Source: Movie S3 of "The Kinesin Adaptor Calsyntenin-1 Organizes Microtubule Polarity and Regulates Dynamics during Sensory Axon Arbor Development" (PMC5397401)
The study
The authors image growing microtubule ends in Rohon-Beard (RB) spinal sensory neurons of living, anaesthetised zebrafish embryos (18-26 h post fertilization), and ask whether the kinesin adaptor Calsyntenin-1 (Clstn-1) affects microtubule behaviour. Each RB neuron has central axons in the spinal cord and a peripheral axon that grows to the skin and branches.

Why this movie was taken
It is an example of an RB neuron in a Clstn-1 loss-of-function mutant (Clstn-1-/-), for comparison with wild type. It is a single greyscale panel showing EB3-GFP, which binds the plus ends of polymerizing microtubules and appears as moving spots ("comets"). Labels in the opening frame mark the cell body, the peripheral axon and, with an arrow, a site near a branch point. Swept-field confocal z-stacks of 40 1-µm sections, every 4.3 s; one second of movie is one minute of real time. Scale bar stated as 10 µm. No clock is visible in the first or last frame.

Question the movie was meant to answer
Where do EB3-GFP comets arise in the mutant's peripheral axon, and in which direction do they travel relative to the cell body?

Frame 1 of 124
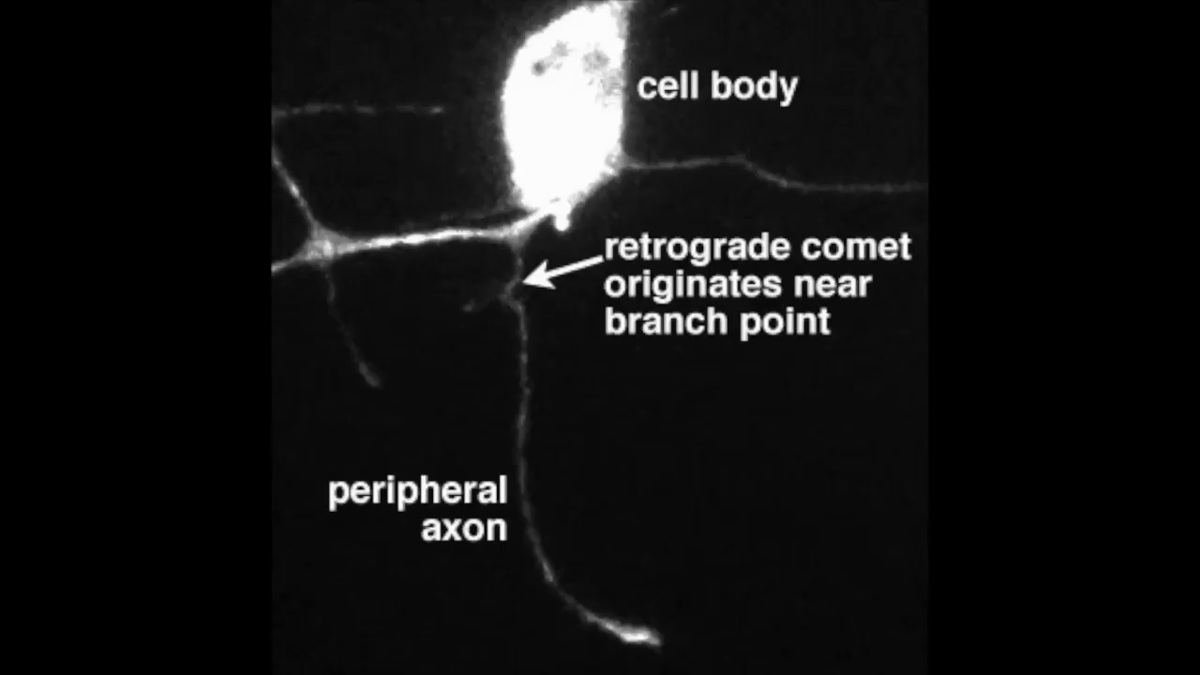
This Rohon-Beard neuron is building its sensory arbor on a scaffold of microtubules, and the experiment asks which way those microtubules point when the kinesin-1 adaptor Clstn-1 is missing. EB3-GFP binds the newly added tubulin cap at a polymerizing plus end and falls off as that lattice ages, so each comet reports growth and polarity, not cargo being carried by a motor. In vertebrate axons generally, most microtubules are plus-end-out, so comets run away from the cell body; a retrograde comet implies a microtubule with its plus end facing the soma. Clstn-1 could influence this by helping kinesin deliver membrane or microtubule regulators, though how is not something this frame can show.

At the start, the soma holds a large EB3-GFP pool that saturates the detector, while thin processes, probably central axons, extend from it on both sides. The peripheral axon leaves the thicker process close to the soma, carries a short side branch near its base, and ends in a bright, slightly swollen tip, probably a growth cone rich in EB3. The branched processes farther away may belong to this neuron or a neighbour. The authors' arrow marks the comet's origin near the branch, but a single frame cannot reveal its direction.

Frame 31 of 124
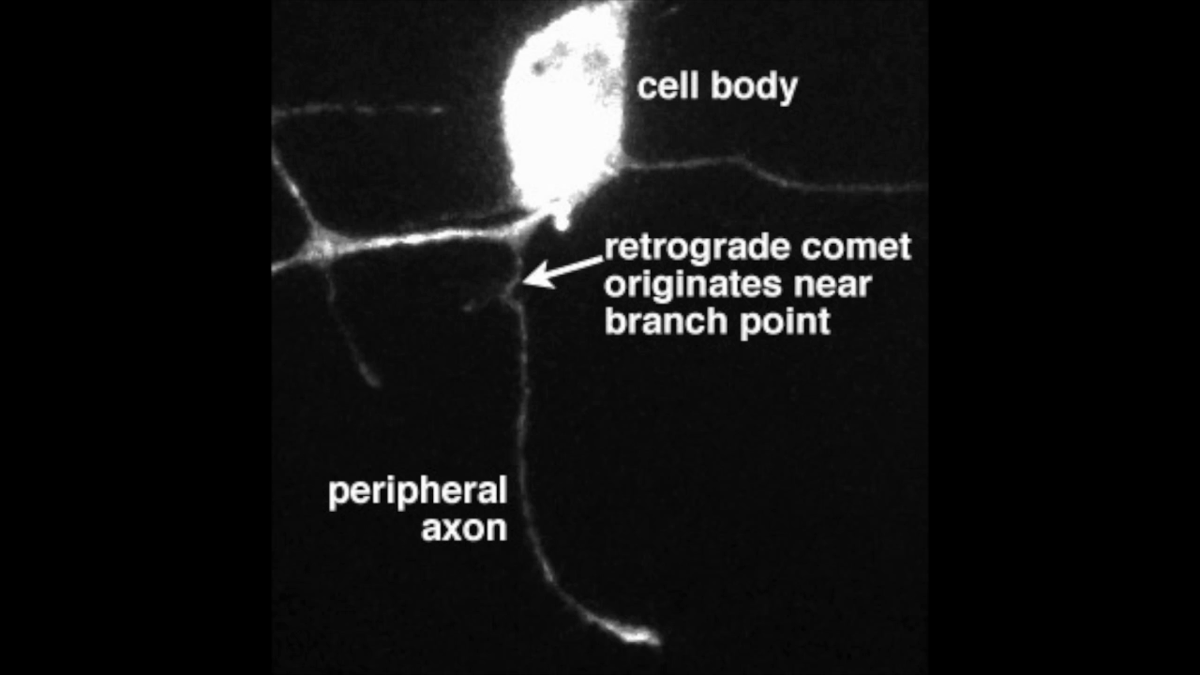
The neuron shows no change here, and this stillness is almost certainly a held title image rather than a pause in microtubule growth. Every EB3-GFP bright point along the peripheral axon, its short side branch and the swollen tip stays in place, down to the mottled detail in the soma. In living axons, EB3 comets typically move on the order of 0.1 µm per second and last tens of seconds to a minute or so. If these frames were consecutive 4.3 s time points, they would span about two minutes, enough for comets to move, vanish and be replaced.

The interval therefore says nothing about whether the mutant's microtubules are stable or stalled, or whether the axon tip is advancing. The retrograde comet near the branch point remains the authors' annotation; its direction has yet to be seen here.

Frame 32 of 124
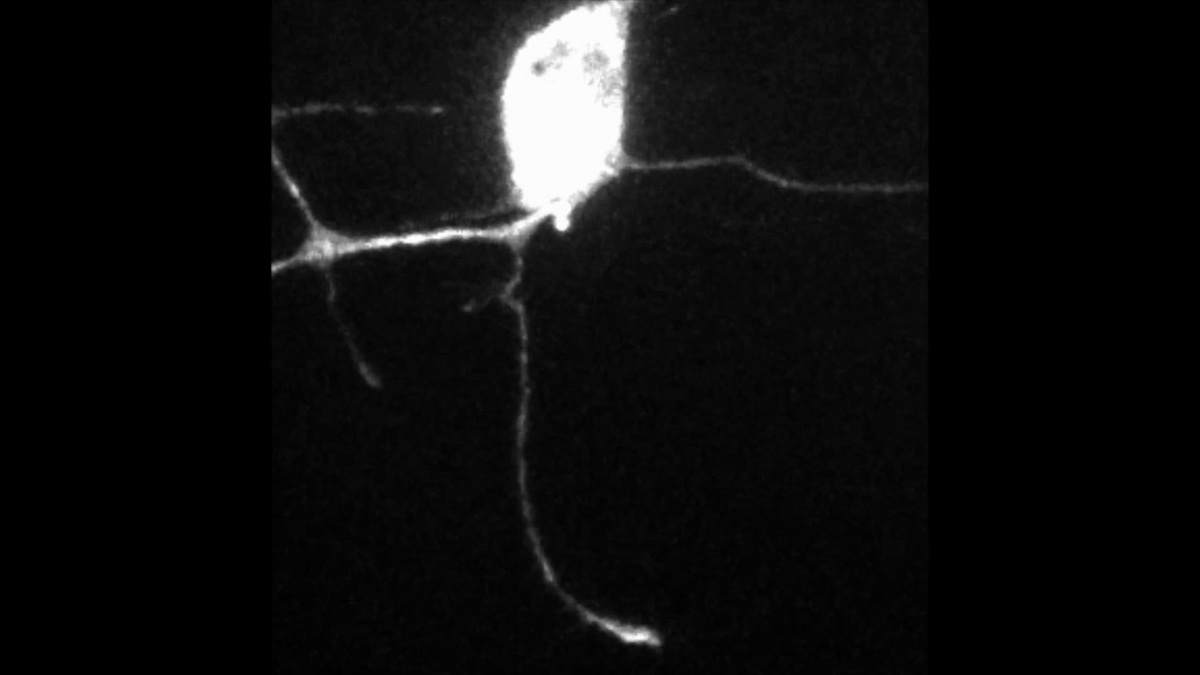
The neuron itself has not changed. The soma, the peripheral axon with its short side branch, and the bright tip match the previous frame, and only the labels have gone. This supports the held-title reading, and this image is probably the starting point of the time-lapse.

With the arrow removed, the stretch of peripheral axon between the thicker process and the branch point shows faint, nearly continuous EB3-GFP, with no isolated comet clearly standing out. That continuous signal is probably soluble EB3-GFP plus weak binding along the microtubule lattice, with overlapping comets possibly adding to it. A polymerizing plus end would have to appear as a brighter spot that shifts between time points. The site is therefore a baseline: a spot that arises here and moves toward the soma would mark a microtubule growing plus-end-in, but neither its origin nor its direction has been shown yet.

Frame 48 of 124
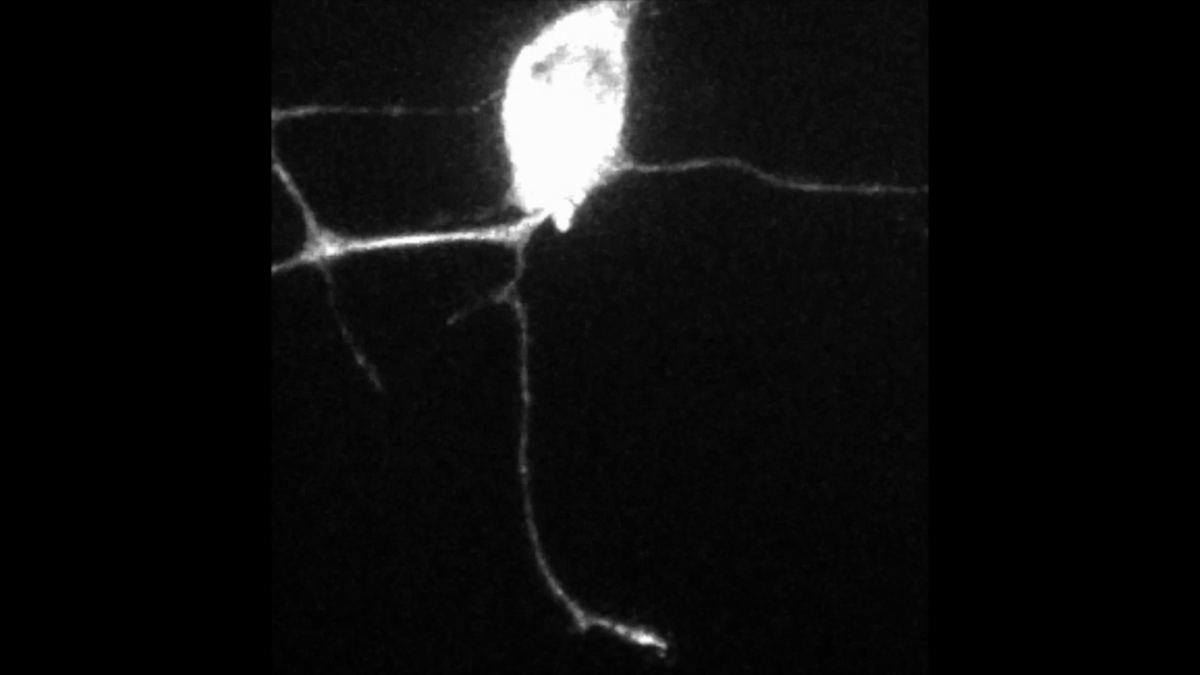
The neuron is polymerizing microtubules outward along its peripheral axon while its processes remodel, which confirms that the earlier stillness was the held title. Each recorded image is shown about twice here, so this interval spans roughly 34 s. Several EB3-GFP spots on the shaft shift toward the tip at each new image, and the clearest, midway down, covers about 5 µm if the magnification matches the companion movies (this one shows no scale bar). That is near 0.14 µm per second, a normal comet speed, so these are plus-end-out microtubules.

The thin process beside the soma grows steadily toward it until its tip meets or crosses the soma's edge in projection; its owner remains uncertain. The short side branch near the base of the peripheral axon wavers, then ends longer and straighter. Near the distal end, the axon bends more sharply and puts out a tiny protrusion at the bend, perhaps a filopodium or nascent branch, while its bright tip narrows and advances only slightly. Such protrusions are typically driven by actin, and soluble EB3-GFP would also fill them, so signal alone does not prove microtubule entry.

Loss of Clstn-1 has not halted polymerization or outgrowth here. No spot has yet run from the branch point toward the soma.

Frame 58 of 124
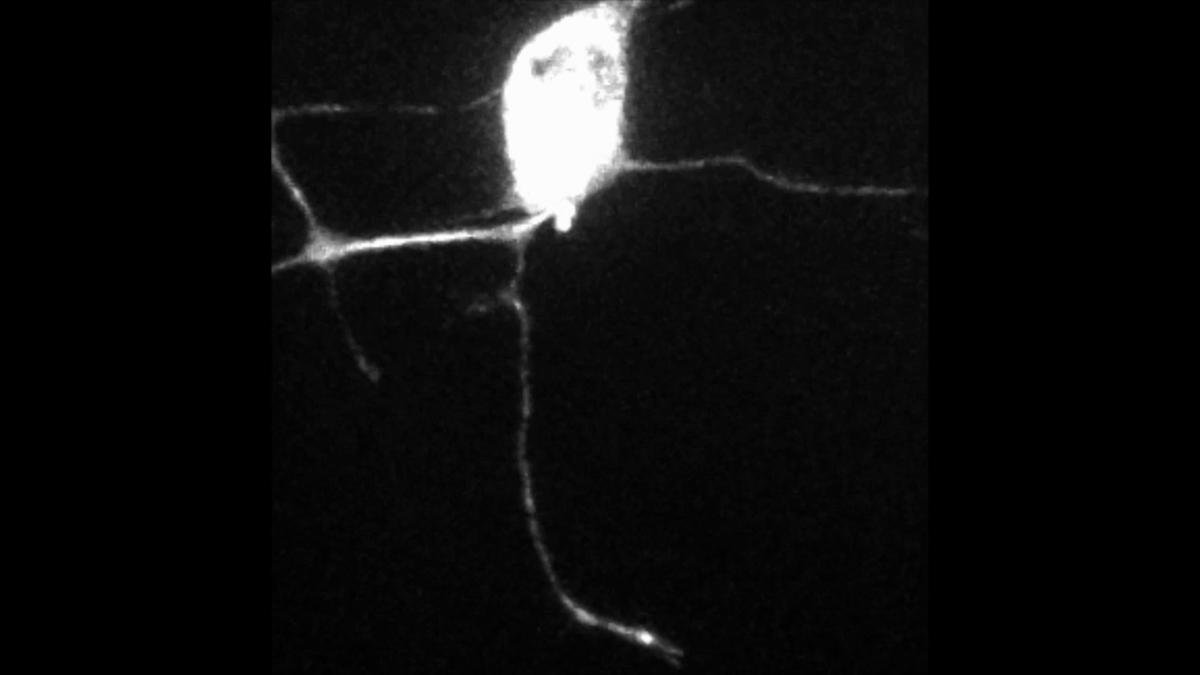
The neuron keeps sending plus ends down the peripheral axon while it trades one protrusion for another, over only about 22 s. Separate EB3-GFP spots on the proximal, middle and distal shaft all move toward the tip, so growing plus-end-out microtubules are spread along its length. At the branch point a bright spot stands out by the end of the interval, just on the tip side of where the side branch leaves; it may be a newly started plus end, and its direction is not yet clear.

The side branch near the base holds its length at first, then fades, blurs and ends shorter, probably wavering and partly retracting, not yet held by stable microtubules. At the distal bend, the small protrusion is reabsorbed, so it was exploratory rather than a new branch. The tip beyond it creeps forward and splays into two fine prongs, as a probing growth cone would.

In the thin process beside the soma, two elongated EB3-GFP segments move toward the soma, probably comets at roughly 0.1 µm per second. If that process was growing toward the soma, as its earlier extension suggested, these comets run toward its own tip, so its microtubules are plus-end-out. This is not evidence of retrograde comets in the peripheral axon.

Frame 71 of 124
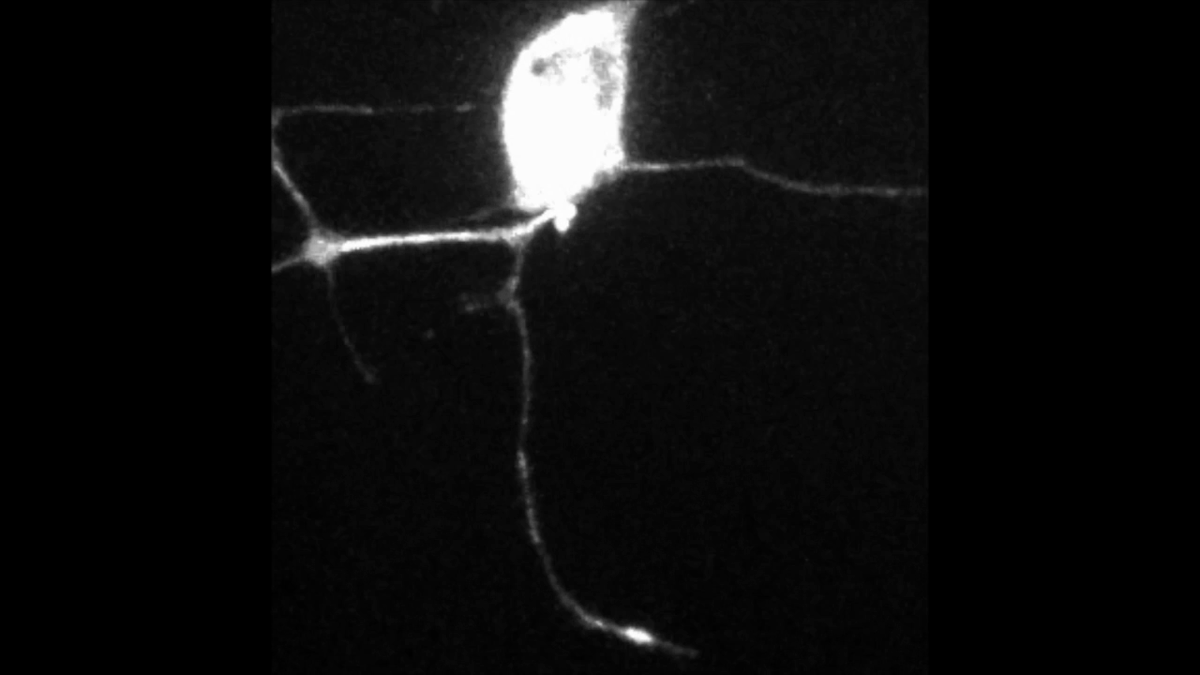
A microtubule at the branch point begins to grow back toward the soma. The bright EB3-GFP spot on the tip side of the branch point lingers there for about 15 s, then shifts across it and by the end lies in the short neck on the soma side. This is the start of a retrograde comet, so at least one microtubule here has its plus end facing the cell body. The spot appears where shaft and side branch meet, which is why the branch point is its likely origin; a minus end anchored there, by nucleation, severing or an inverted fragment, would produce it, but the EB3-GFP signal cannot say which.

The rest of the axon keeps its usual polarity: other spots on the shaft continue toward the tip, though one midway down hardly moves and may be paused. At the tip, the two prongs give way to a single thin process that reaches slightly farther, while the EB3-rich swelling behind it lengthens and shifts slightly back, too slowly for a comet.

In the thin process beside the soma, the EB3-GFP segments keep advancing toward its end. The side branch flickers, and a speck beyond its visible end moves slightly outward; if a neck too thin to resolve joins them, the branch is still extending and my reading of retraction is doubtful.

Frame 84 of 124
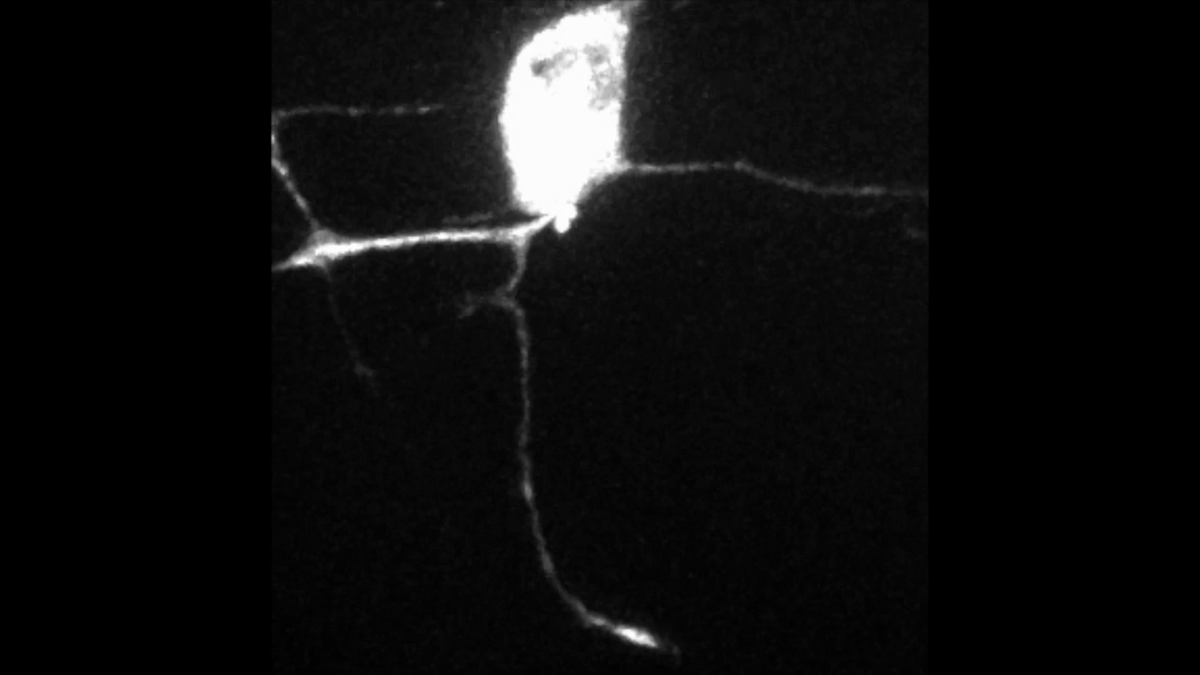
A microtubule in the peripheral axon grows from the branch point to the axon's base, with its plus end leading toward the soma. The EB3-GFP comet lies just on the soma side of the branch point early on, draws out into a streak through the middle of the short neck, and reaches the junction with the thick process by the end, about 26 s in all. Its pace, near 0.15 µm per second if the magnification matches the companion movies, is that of the outward comets, so this is ordinary polymerization on a microtubule pointing the other way. It merges with the bright signal there, so whether it turns toward the soma or stops is hidden.

Elsewhere growth still runs outward. In the thick process, the EB3-GFP-rich stretch pushes past the far junction into the limb leading away from the soma, probably a group of plus-end-out microtubules entering one branch, perhaps with EB3-filled cytoplasm. On the peripheral shaft, the spot that had barely moved starts toward the tip late in the interval, and a second spot nearer the bend also runs outward.

The fine process beyond the distal swelling shortens, and the thin process beside the soma also draws back or leaves focus. The side branch stays short and ends in a small fork, and the speck beyond it disappears, which weakens my suggestion that the two were connected.

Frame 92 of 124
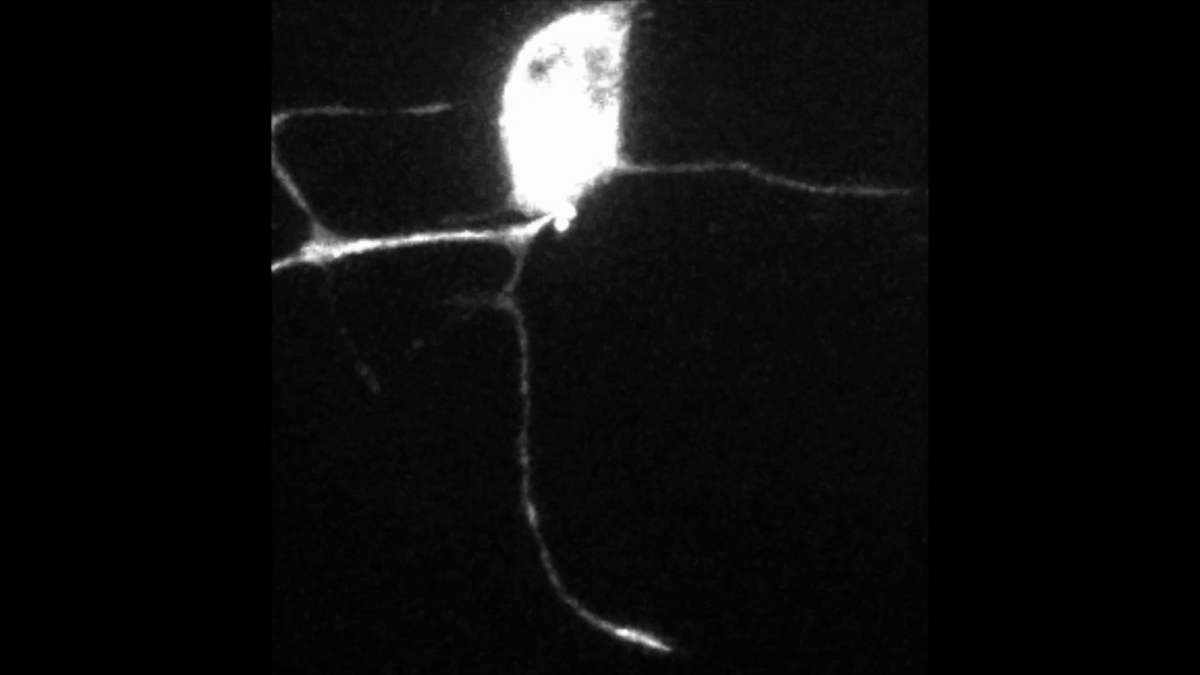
With the retrograde comet gone into the base, the neuron is again mainly sending growing plus ends outward along its peripheral axon. The spot on the distal shaft shifts away from the soma at every new image, now at typical comet speed after its slow start, and another spot follows it farther up the shaft. Both fit plus-end-out microtubules, so the inward-growing end was an exception within an axon of mostly normal polarity. At the axon's end, the EB3-rich swelling stretches into the fine process ahead of it while the outer limit barely moves. Microtubules are therefore probably invading a protrusion that already existed, a step that in other axons helps convert exploratory membrane into stable shaft; inflow of soluble EB3-GFP could look similar.

The thin process beside the soma regains a little length behind a bright end segment, so its earlier withdrawal was not lasting. The side branch loses its fork and thins to a faint wisp. The speck beyond it reappears and stays nearly still, leaving their connection unsettled and giving no sign of a comet.

In the neck between branch point and thick process the signal falls back, and no second comet toward the soma can be followed there over these 17 s.

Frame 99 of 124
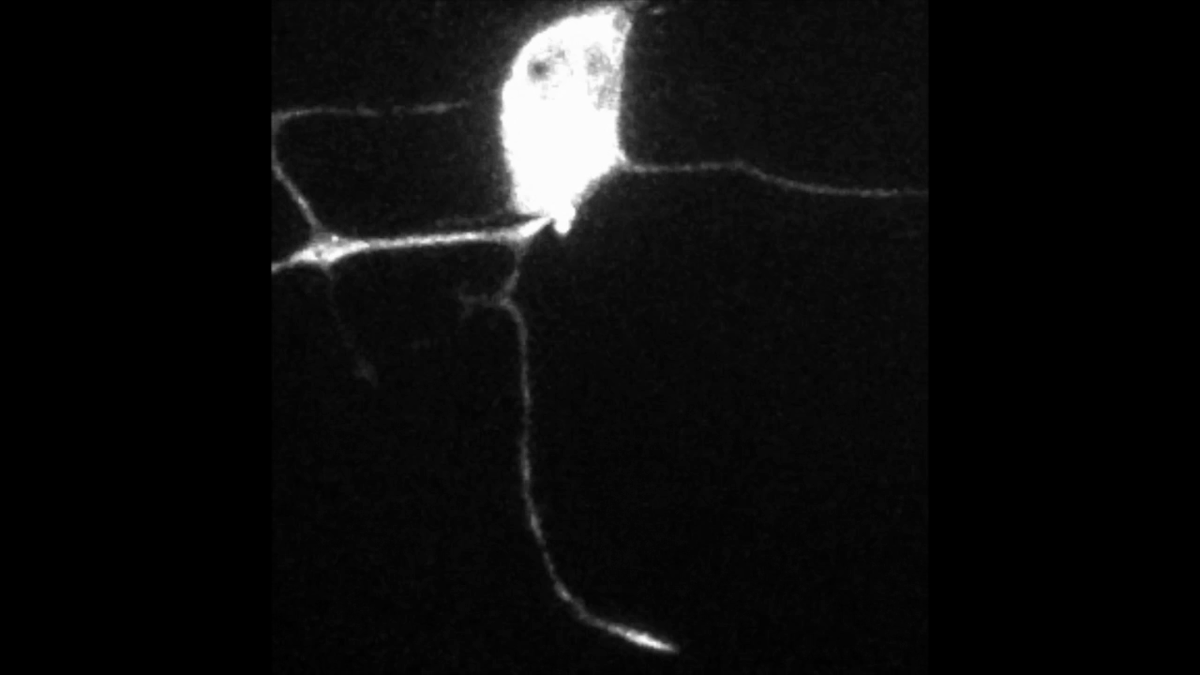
The neuron is still growing plus ends outward while its tips advance only slightly, over about 13 s. On the distal shaft, the EB3-GFP comet moves farther from the soma and becomes more drawn out, another follows it higher up the shaft, and a short bright segment stands out at the bend beyond it. The first spot has been visible for a little over a minute, paused for about half that time and then running; that fits one long-lived plus end that stalled and resumed, though several microtubules growing in succession could look the same. At the axon's end, the EB3-rich swelling moves forward with the tip, as expected if plus ends keep pace with protrusion.

The thin process beside the soma gains a little length, mostly late, while its end segment dims, perhaps as growing ends finish or leave focus. The side branch retracts its wisp and ends in a short fork again; the speck beyond it fades. This repeated cycling suggests the branch has not been stabilized.

The base of the peripheral axon, where the earlier retrograde comet ran, is now dim, and no further comet toward the soma can be followed there.

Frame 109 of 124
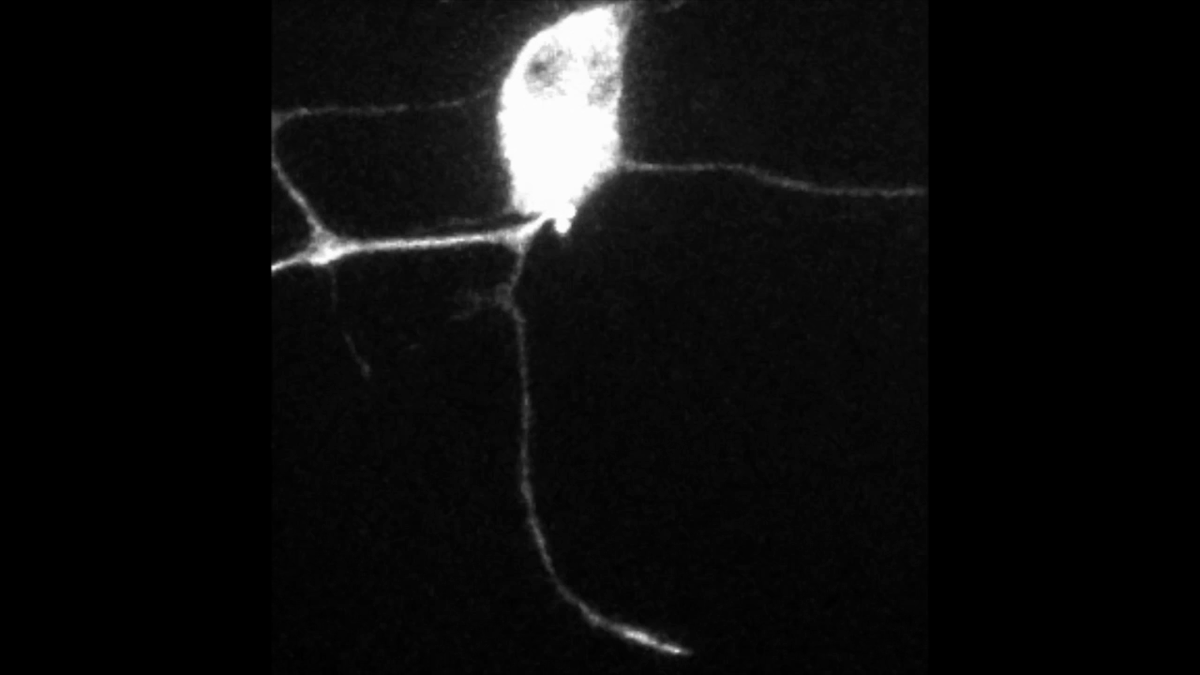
The neuron advances its tip while the growing microtubule ends behind it turn over, within about 22 s. The peripheral axon tip extends a short distance in small steps, and its EB3-rich swelling moves with it while becoming narrower and dimmer, so polymerizing plus ends, or EB3-filled cytoplasm, still keep pace with outgrowth. On the shaft behind, the drawn-out comet fades but can still be traced faintly toward the tip, probably as its cap of new tubulin shrinks with slower growth. Two spots nearer the soma also move outward; the farther of these is lost before the end, so individual plus ends stop while others go on.

The thin process beside the soma curves in and meets the soma's edge again, although contact cannot be told from overlap.

The side branch briefly shows a faint thread running out toward the speck, then the thread breaks up and dims. This restores my suggestion, which I had weakened, that the speck lies on a very thin extension of this branch, probably a filopodium containing little microtubule.

At the branch point the signal brightens slightly late on, the kind of site from which the retrograde comet started, but nothing leaves it toward the soma.

